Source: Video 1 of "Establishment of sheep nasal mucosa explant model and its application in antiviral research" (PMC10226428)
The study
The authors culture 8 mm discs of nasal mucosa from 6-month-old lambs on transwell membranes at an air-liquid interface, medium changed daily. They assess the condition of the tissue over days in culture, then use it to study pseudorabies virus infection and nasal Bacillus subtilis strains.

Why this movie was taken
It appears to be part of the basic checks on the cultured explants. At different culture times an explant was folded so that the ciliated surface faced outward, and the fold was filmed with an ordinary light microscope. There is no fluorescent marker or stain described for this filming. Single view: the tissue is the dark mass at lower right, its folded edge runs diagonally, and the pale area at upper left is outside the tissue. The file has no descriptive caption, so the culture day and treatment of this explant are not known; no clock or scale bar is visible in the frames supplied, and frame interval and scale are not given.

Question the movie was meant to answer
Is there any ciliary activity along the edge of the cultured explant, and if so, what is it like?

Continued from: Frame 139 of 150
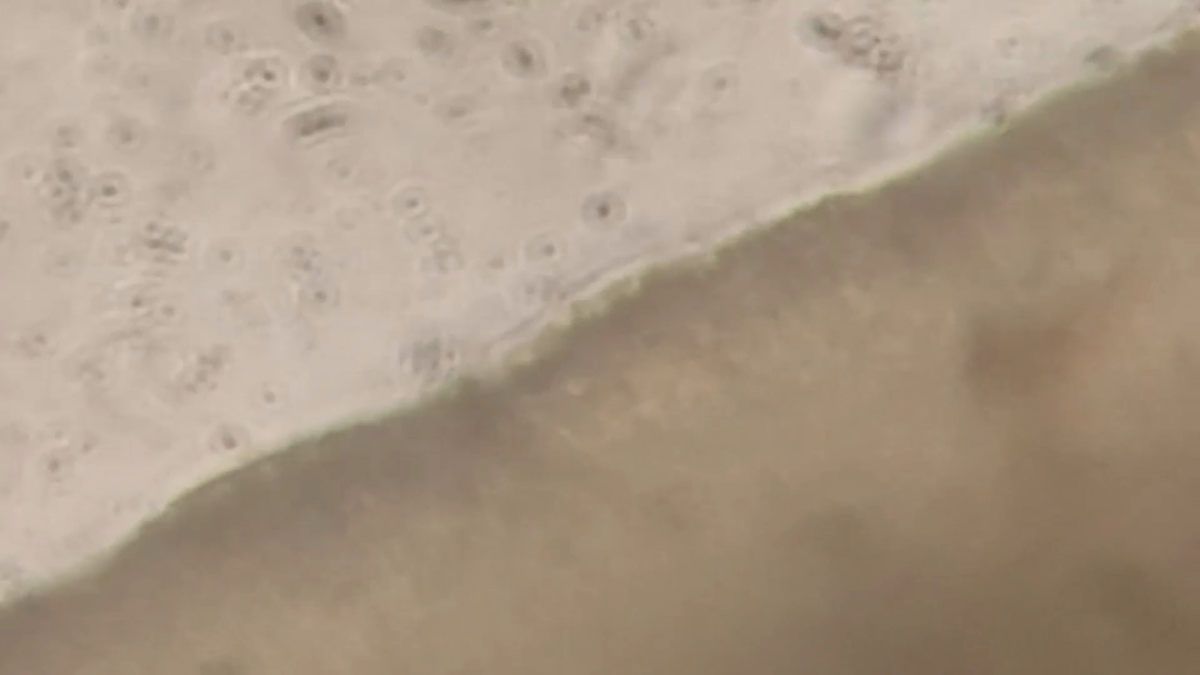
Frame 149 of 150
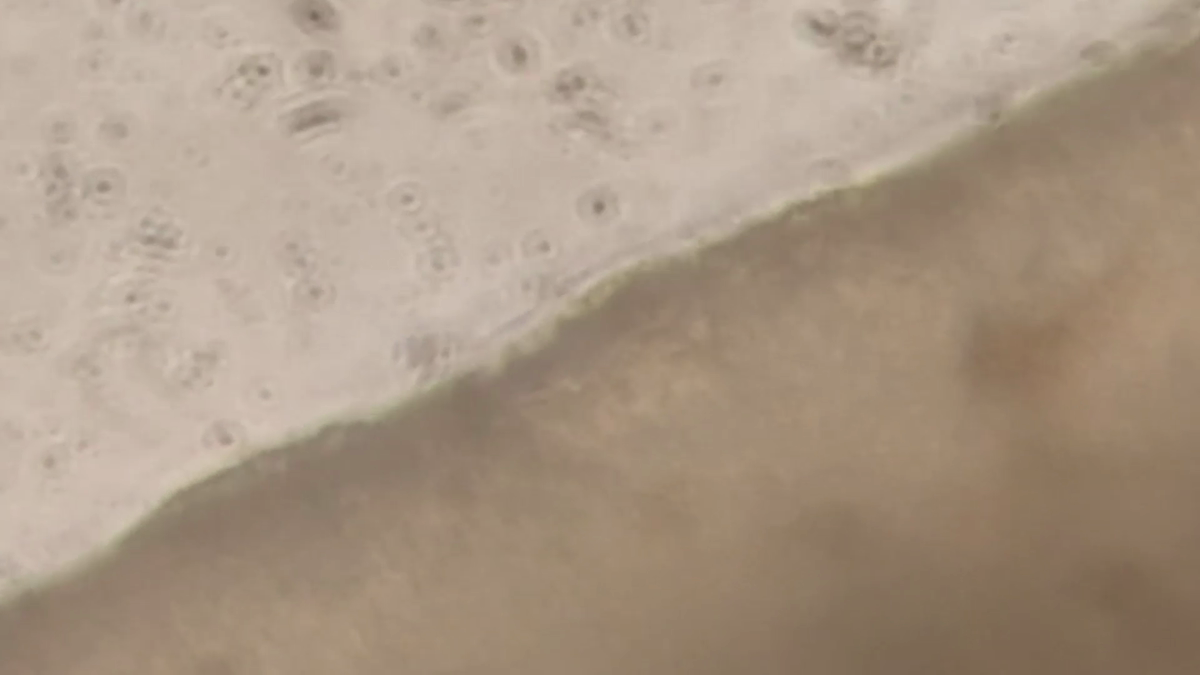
The epithelium's apical fringe along the middle of the fold keeps rippling to the end, so ciliary beating there remains the best reading. Its rounded teeth become finer by 141, are more notched at 142, smoother at 144, uneven again through 146-147 and flatter by 149, while the clump beside them stays anchored. In nine of ten steps the pattern advances toward the clump, and both flanks ripple the same way in eight of ten.

The current continues in the opposite direction. The pale body that had passed the active patch moves on along the fold as a blurred streak toward the edge of the field, the farther one follows at about the same speed, and a broad, strongly defocused body trails far out. A small body also glides past just beyond the middle fringe in the last few frames. A faint rounded outline against the flank away from the clump at 141 stays put; it is probably a shed cell or mucus stuck there rather than cargo.

Overall, the movie supports coordinated ciliary activity as probable and one-way fluid movement as definite, but does not prove that the cilia drive that current.

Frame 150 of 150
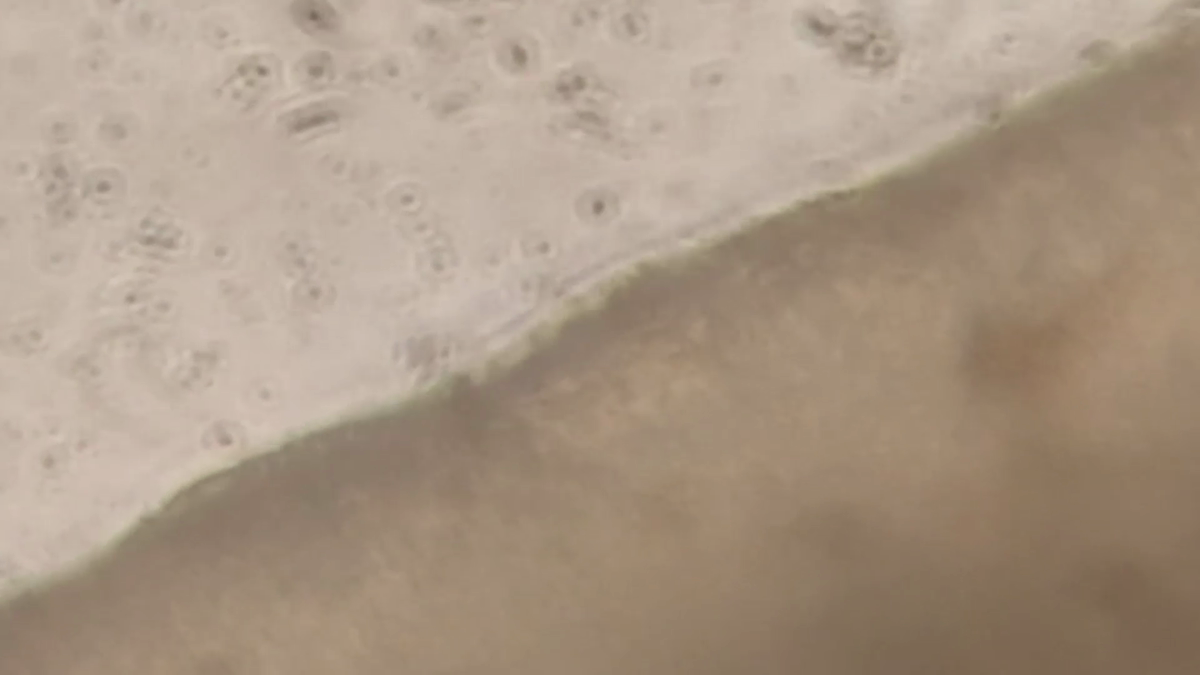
The epithelium ends the movie still reworking its apical fringe along the middle of the fold, probably because its cilia are still beating. The flatter edge becomes a row of finer, more separate teeth from beside the anchored clump almost to the far end of the active stretch, and the streak just outside them becomes clearer. The clump and settled bodies hold position, so the tissue has not moved. The smoother flank beyond the clump loses some fine unevenness over the same step, however, so patchy compression probably contributes and this step alone cannot establish a stroke.

The rounded outline against the opposite flank flattens to a faint trace, but it has come and gone at that same spot through much of the movie, so it is most likely a stuck cell or mucus whose detail the video keeps losing. Blurred bodies in the fluid, including a small one just beyond the fringe, move one more step along the fold. Coordinated ciliary activity and a steady current are both still present at the end.

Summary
Ciliated cells of nasal epithelium use ATP-powered dynein to bend their cilia, and the asymmetric strokes push mucus and fluid along the surface. In this folded sheep explant, the apical fringe along the middle of the fold alternated between fine serration and coarse teeth from the first frames to the last. The changes were not random: in about 86% of steps the pattern moved along the surface in one direction, toward the small anchored clump, most regularly at 1-19, 82-87 and 113-133. Both flanks rippled the same way more faintly; the one beyond the clump was clearest at 38-48. The tissue just beneath showed no comparable ripple beneath the middle and the flank beyond the clump; beneath the other flank a weaker one was present. Cilia beating in sequence, a metachronal wave, are the probable cause, although compression altered the sharpness of the teeth at times.

Fluid carried bodies the opposite way along the fold throughout: one near the tissue by frame 19, fainter ones at 20-60, a ring-like body at 57-79, faint ones to 100, and several at 101-150. They crossed at a steady 2% or so of the field's width per frame, passing settled bodies without dislodging them. Speeds were similar near and far from the tissue, so cilia or bulk drift could drive the current. The tissue border stayed continuous, and I saw no lasting gain or loss of activity.

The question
Yes, ciliary activity is probably present, along most of the visible edge and strongest in the middle. It looks coordinated: the ripple runs along the fringe and against the fluid current, with local patches tending to return about every four to five frames. At 30 frames per second that would be about 6-7 beats per second, but the frame interval is unknown, so the beat frequency is not established. If the beat is faster than half the frame rate, both the rate and the direction of the ripple would be misread. The direction was unclear in a few short intervals (67-71, 133-138). One-way transport is clear, but its driver is unproven. Single cilia are never resolved, and culture day and treatment are unknown.

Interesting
1. The ripple appears to run against the fluid flow, the antiplectic arrangement. In excised sheep trachea, with beats of 10-15 per second, waves ran with transport instead (PMC8827335). The nose may differ, or undersampling may have reversed the apparent wave. Confidence in a travelling ripple is high, in its true direction low to moderate. Filming the same fold at 200 frames per second or more would settle it.

2. The ripple is coarse and low on the flank beyond the clump and finely toothed in the middle. Ciliated cells may be denser in the middle, or the flank may be seen at a different tilt or focus. Confidence is low to moderate. High-speed imaging through several focal planes, then acetylated-tubulin staining of the same fold, would separate these.

3. The current held nearly the same speed for all 150 frames, and bodies at different distances from the tissue moved at similar speeds. A steady flow argues against a push left over from folding, but not against convection or drainage. The one-way flow is near certain; that one granular body (125-128) is a shed cell is only likely, and ciliary drive is unproven. Tracking beads beside live explants, explants with dynein inhibited, and no tissue would identify the driver; viability and cytokeratin staining would identify the bodies.

4. A faint line just outside the teeth fades, doubles and returns (71-87, 150). It could be mucus resting on the cilia tips, or the envelope of their strokes; an optical edge effect remains possible. Confidence is low. Labelling mucus with a fluorescent lectin, or washing it off with a mucolytic, would test this.

